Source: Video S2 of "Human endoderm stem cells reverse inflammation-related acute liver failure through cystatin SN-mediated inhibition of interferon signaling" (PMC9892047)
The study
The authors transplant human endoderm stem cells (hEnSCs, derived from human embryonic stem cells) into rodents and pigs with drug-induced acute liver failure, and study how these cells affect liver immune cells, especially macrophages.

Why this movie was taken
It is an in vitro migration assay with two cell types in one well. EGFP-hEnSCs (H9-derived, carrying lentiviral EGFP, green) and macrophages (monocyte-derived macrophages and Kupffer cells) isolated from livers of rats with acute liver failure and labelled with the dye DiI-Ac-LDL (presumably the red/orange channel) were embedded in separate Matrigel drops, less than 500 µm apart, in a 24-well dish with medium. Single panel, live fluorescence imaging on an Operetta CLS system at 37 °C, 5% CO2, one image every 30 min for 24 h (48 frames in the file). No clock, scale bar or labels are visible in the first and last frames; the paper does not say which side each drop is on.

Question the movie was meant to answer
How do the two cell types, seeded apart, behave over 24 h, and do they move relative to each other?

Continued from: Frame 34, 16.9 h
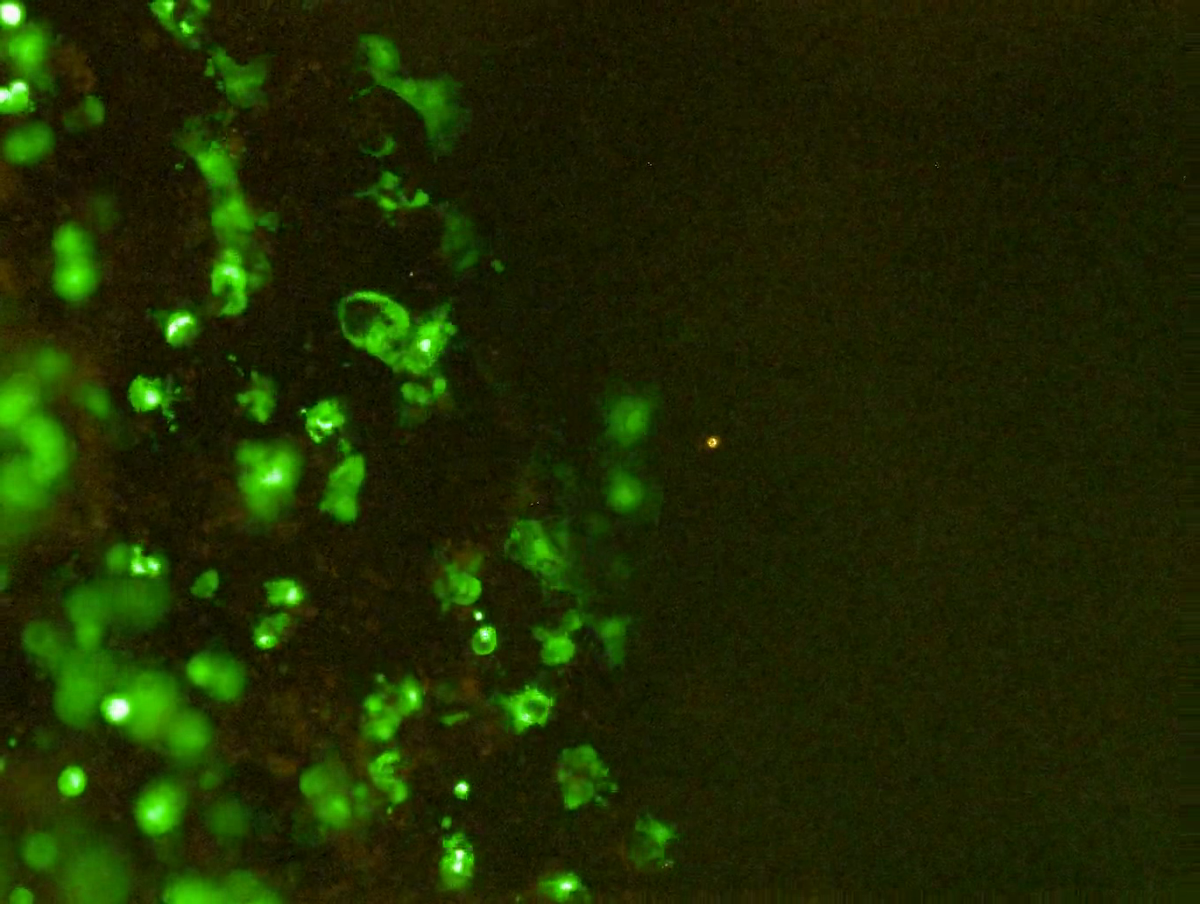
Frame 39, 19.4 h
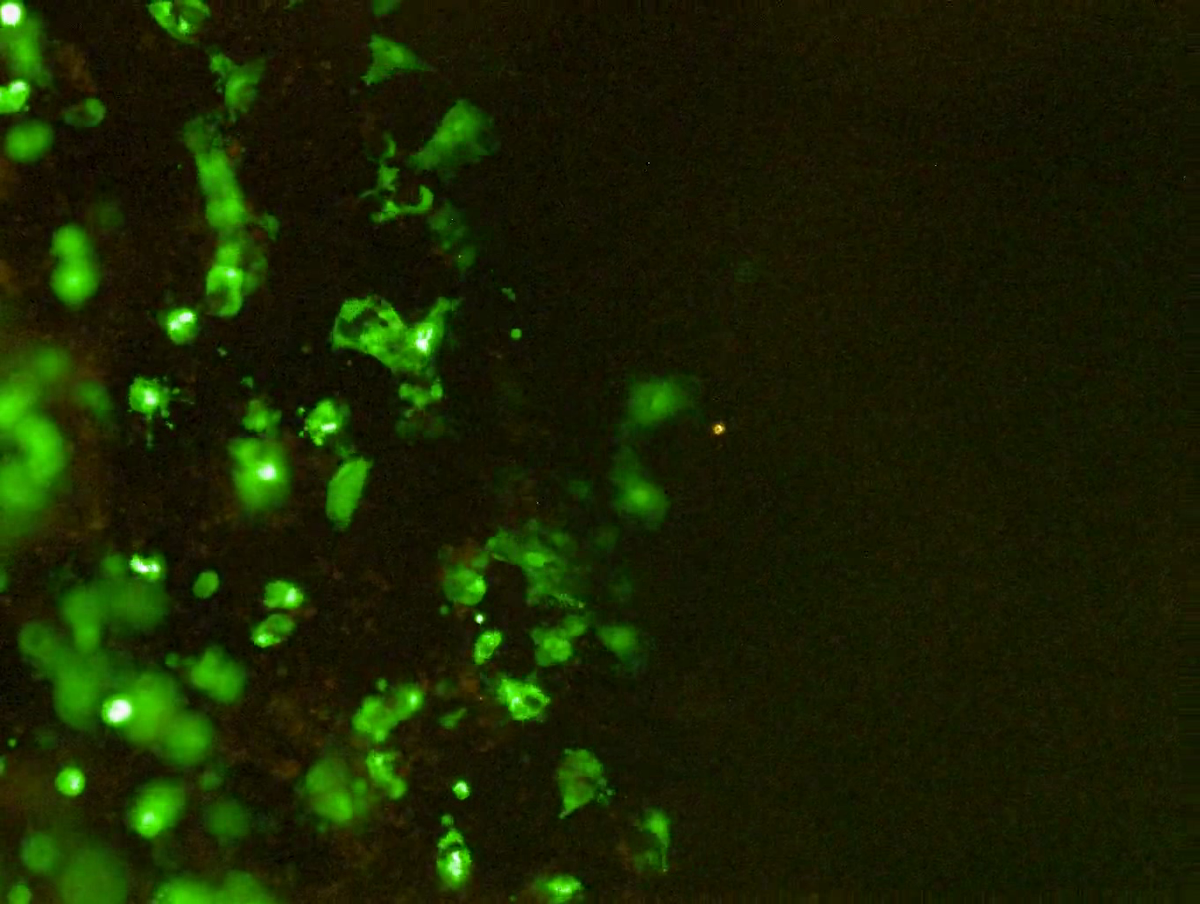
The hEnSCs keep dispersing outward as individuals, mainly by loosening their contacts. Near one end of the margin, a joined pair thins at its bridge and separates by 18.4 h. The outer partner then moves outward and along the margin, while the one left behind tapers to a point. Actomyosin pulling against weakened cadherin junctions would probably explain this.

The upper body of the broad group gains about half a cell width and its neighbour less. As its outer edge extends, this halves the upper cell's gap to the DiI-like speck, to a little over half a cell width, mostly through hEnSC movement; the speck shifts only slightly, along the margin. Attraction is possible, but dispersal elsewhere toward no visible partner remains an equally good explanation.

Farther in, the perforated sheet's thin arm thickens and its dark space becomes irregular, which weakens the case for a lumen. From 17.4 h, a small round EGFP-positive body leaves this sheet, travelling outward and slowing; without protrusions, a shed fragment seems likelier than a crawling cell. The once-beaded cell near the margin, now compact, elongates to a point by 18.9 h, which suggests that it recovered from blebbing, unless a neighbour has replaced it in view.

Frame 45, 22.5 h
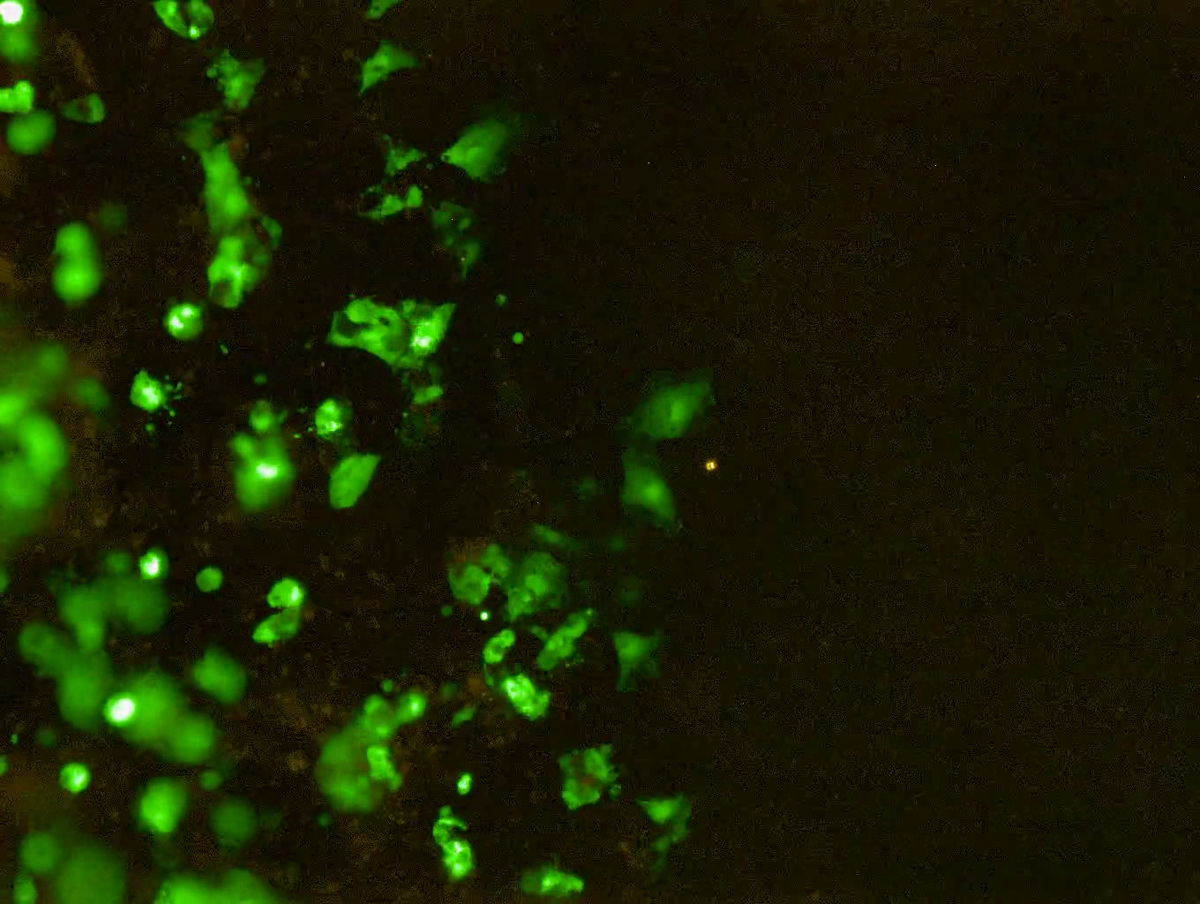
The hEnSCs at the sparse margin now mostly polarise and renew contacts, with small outward gains. The upper lead cell extends a pointed outer tip and its neighbour becomes angular, and thin margins nearly bridge the two by 22.0-22.5 h. Near one end, another cell stays stretched toward the branched cell behind it, then draws its rear to a point and gains under half a cell width; RhoA-driven rear contraction would probably explain this.

Farther in, a loose group contracts into a compact, lobed mass, leaving a thin EGFP-positive strip, while nearby rounded cells merge into a continuous cluster. So cohesion and dispersal coexist, probably through a shifting balance of cadherin adhesion and matrix grip.

The DiI-like speck slides about half a cell width along the margin, mainly before 20.9 h, away from the upper cell's advancing tip, so their near-approach led to no pairing. This weakens the case for mutual attraction and favours passive drift. The small round EGFP-positive body has nearly stopped, consistent with a shed fragment.

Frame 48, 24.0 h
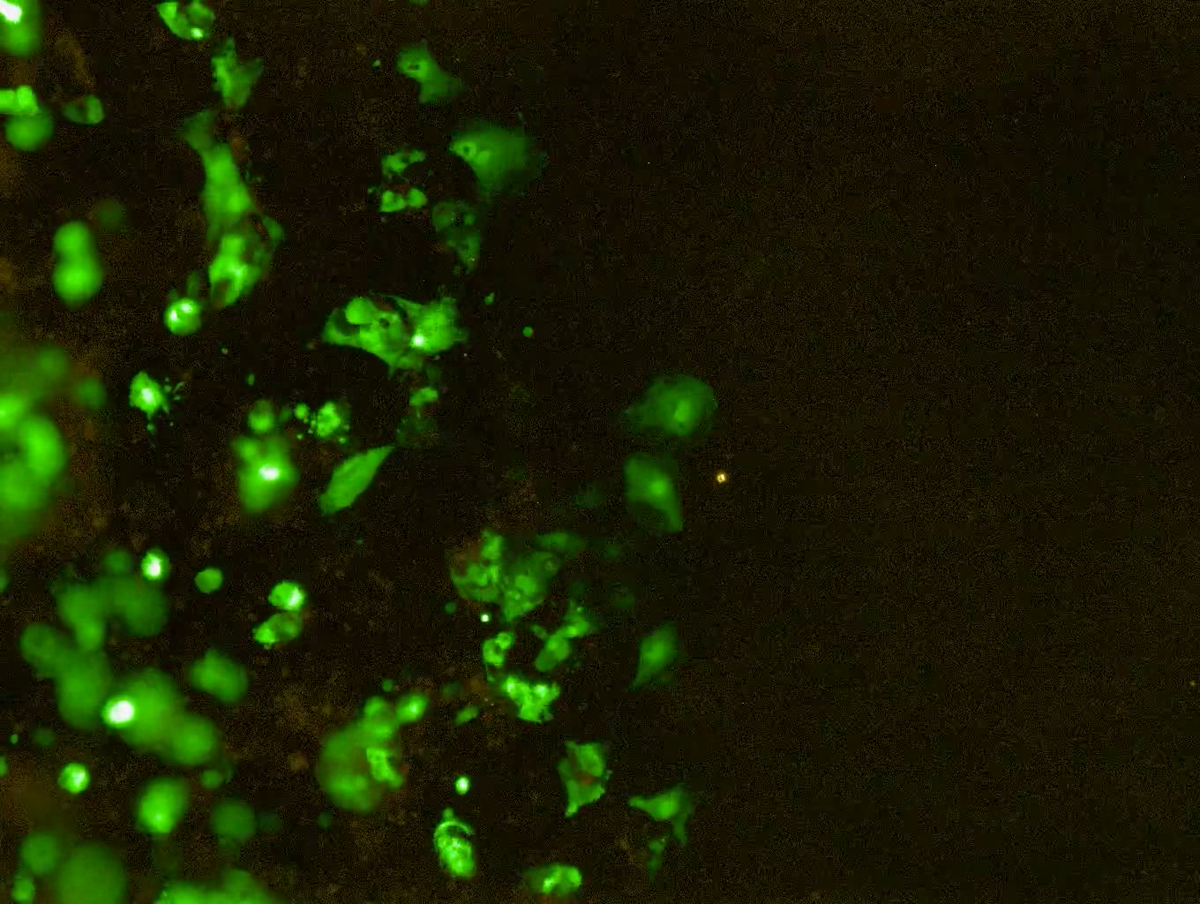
The hEnSCs end the day still dispersing cell by cell. Near one end of the margin, an elongated cell crawls outward by nearly one cell width, while its broader neighbour throws out a thin process at 23.5 h and by 24.0 h has a fan-like outer edge, probably a Rac-driven lamella. The upper lead cell loses its pointed tip and rounds outward, and its near-bridge to the lower cell does not persist. Below them, a triangular cell narrows into a spindle as it gains ground.

Farther in, two clusters join and rearrange, and a tapering cell stretches toward dim granular material. A bright cell nearby, already flanked by small EGFP-positive beads, puts out a larger one at 23.5 h, suggesting continued blebbing or early apoptosis.

The DiI-like speck slides along the margin and slightly away from the hEnSCs, which further favours passive drift. The faint DiI-like patches among the hEnSCs still lie where they were at midday of the recording, so no labelled population has streamed toward or away from them. Over 24 h the hEnSCs became motile and spread into open space, but no clear macrophage population approached, so attraction between the two remains untested by this view.

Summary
Human endoderm stem cells in Matrigel changed over 24 h from mostly rounded, embedded cells into spread, individually crawling ones. From 0 to 4.6 h, cells at the sparse margin extended and retracted processes with little net advance, probably testing grip on the laminin-rich matrix. From about 5 h some spread, polarised and crawled, first along the margin, and one retreated inward by nearly a cell width before respreading. Outward gains began by 13.8 h and were clearest from 14 to 19 h. By 24.0 h the lead cells lay roughly two cell widths beyond their starting edge.

The advance was never a coordinated front. Cells stretched, released neighbours and rounded up again, while others joined into columns and sheets. Shifting cadherin adhesion, integrin grip and actomyosin contraction would probably explain this mixture, although none was labelled. The deeper, compact clusters barely moved. The presumed DiI signal was faint and granular among the hEnSCs from the start; it dimmed early, but the patches that remained kept their places. One isolated DiI-like speck approached in steps until about 11 h, then stayed near the margin.

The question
The movie answers partly. The hEnSCs clearly become motile and disperse outward: comparing 0.0, 13.8, 19.4 and 24.0 h shows lead cells farther into the open space and more spread. Movement relative to macrophages is not shown clearly, because no opposing macrophage drop or advancing labelled population is visible, and the DiI-like patches already among the hEnSCs show no directed shift.

The isolated speck and the upper lead cells do come close, by speck movement up to about 11 h and mostly by hEnSC movement from 13.8 to 19.4 h, when about half a cell width separates them. However, the speck shows no protrusions and later slides along the margin. Mutual attraction is possible, but drift plus dispersal into free space fits equally well. A hEnSC-only drop and verified macrophages would be needed.

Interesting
Motility depends on location: margin cells spread and crawl while deep clusters stay nearly fixed. Compact contacts, gel depth or limited free space could restrain them. I am fairly sure of the difference, not its cause. Varying cell density and gel stiffness, or blocking E-cadherin or integrin β1, would test this.

Beaded cells may not all have been dying. Two are beaded at 4.6 h, yet both sites hold smooth, compact EGFP-positive bodies by 13.8 h. The one near the margin can be followed from beads to a ring, then to a rounded body that elongates by 18.9 h. Reversible, myosin-driven blebbing is known in freshly plated human embryonic stem cells, where laminin suppresses it, although there it is confined mainly to the first hour and later blebbing is apoptotic (PMC6414319). Confidence is moderate for the marginal cell and low for the inner one, because neighbours could replace them in view. Annexin V, a caspase-3/7 reporter and myosin or ROCK inhibition would help.

One hEnSC sheet encloses a dark space by 16.9 h, which is irregular at 19.4 h and mostly filled or closed by 24.0 h. It could be a transient gap, a vacuole or an unlabelled cell; a lumen seems unlikely. Confocal stacks with ZO-1, podocalyxin and macrophage markers would distinguish these.

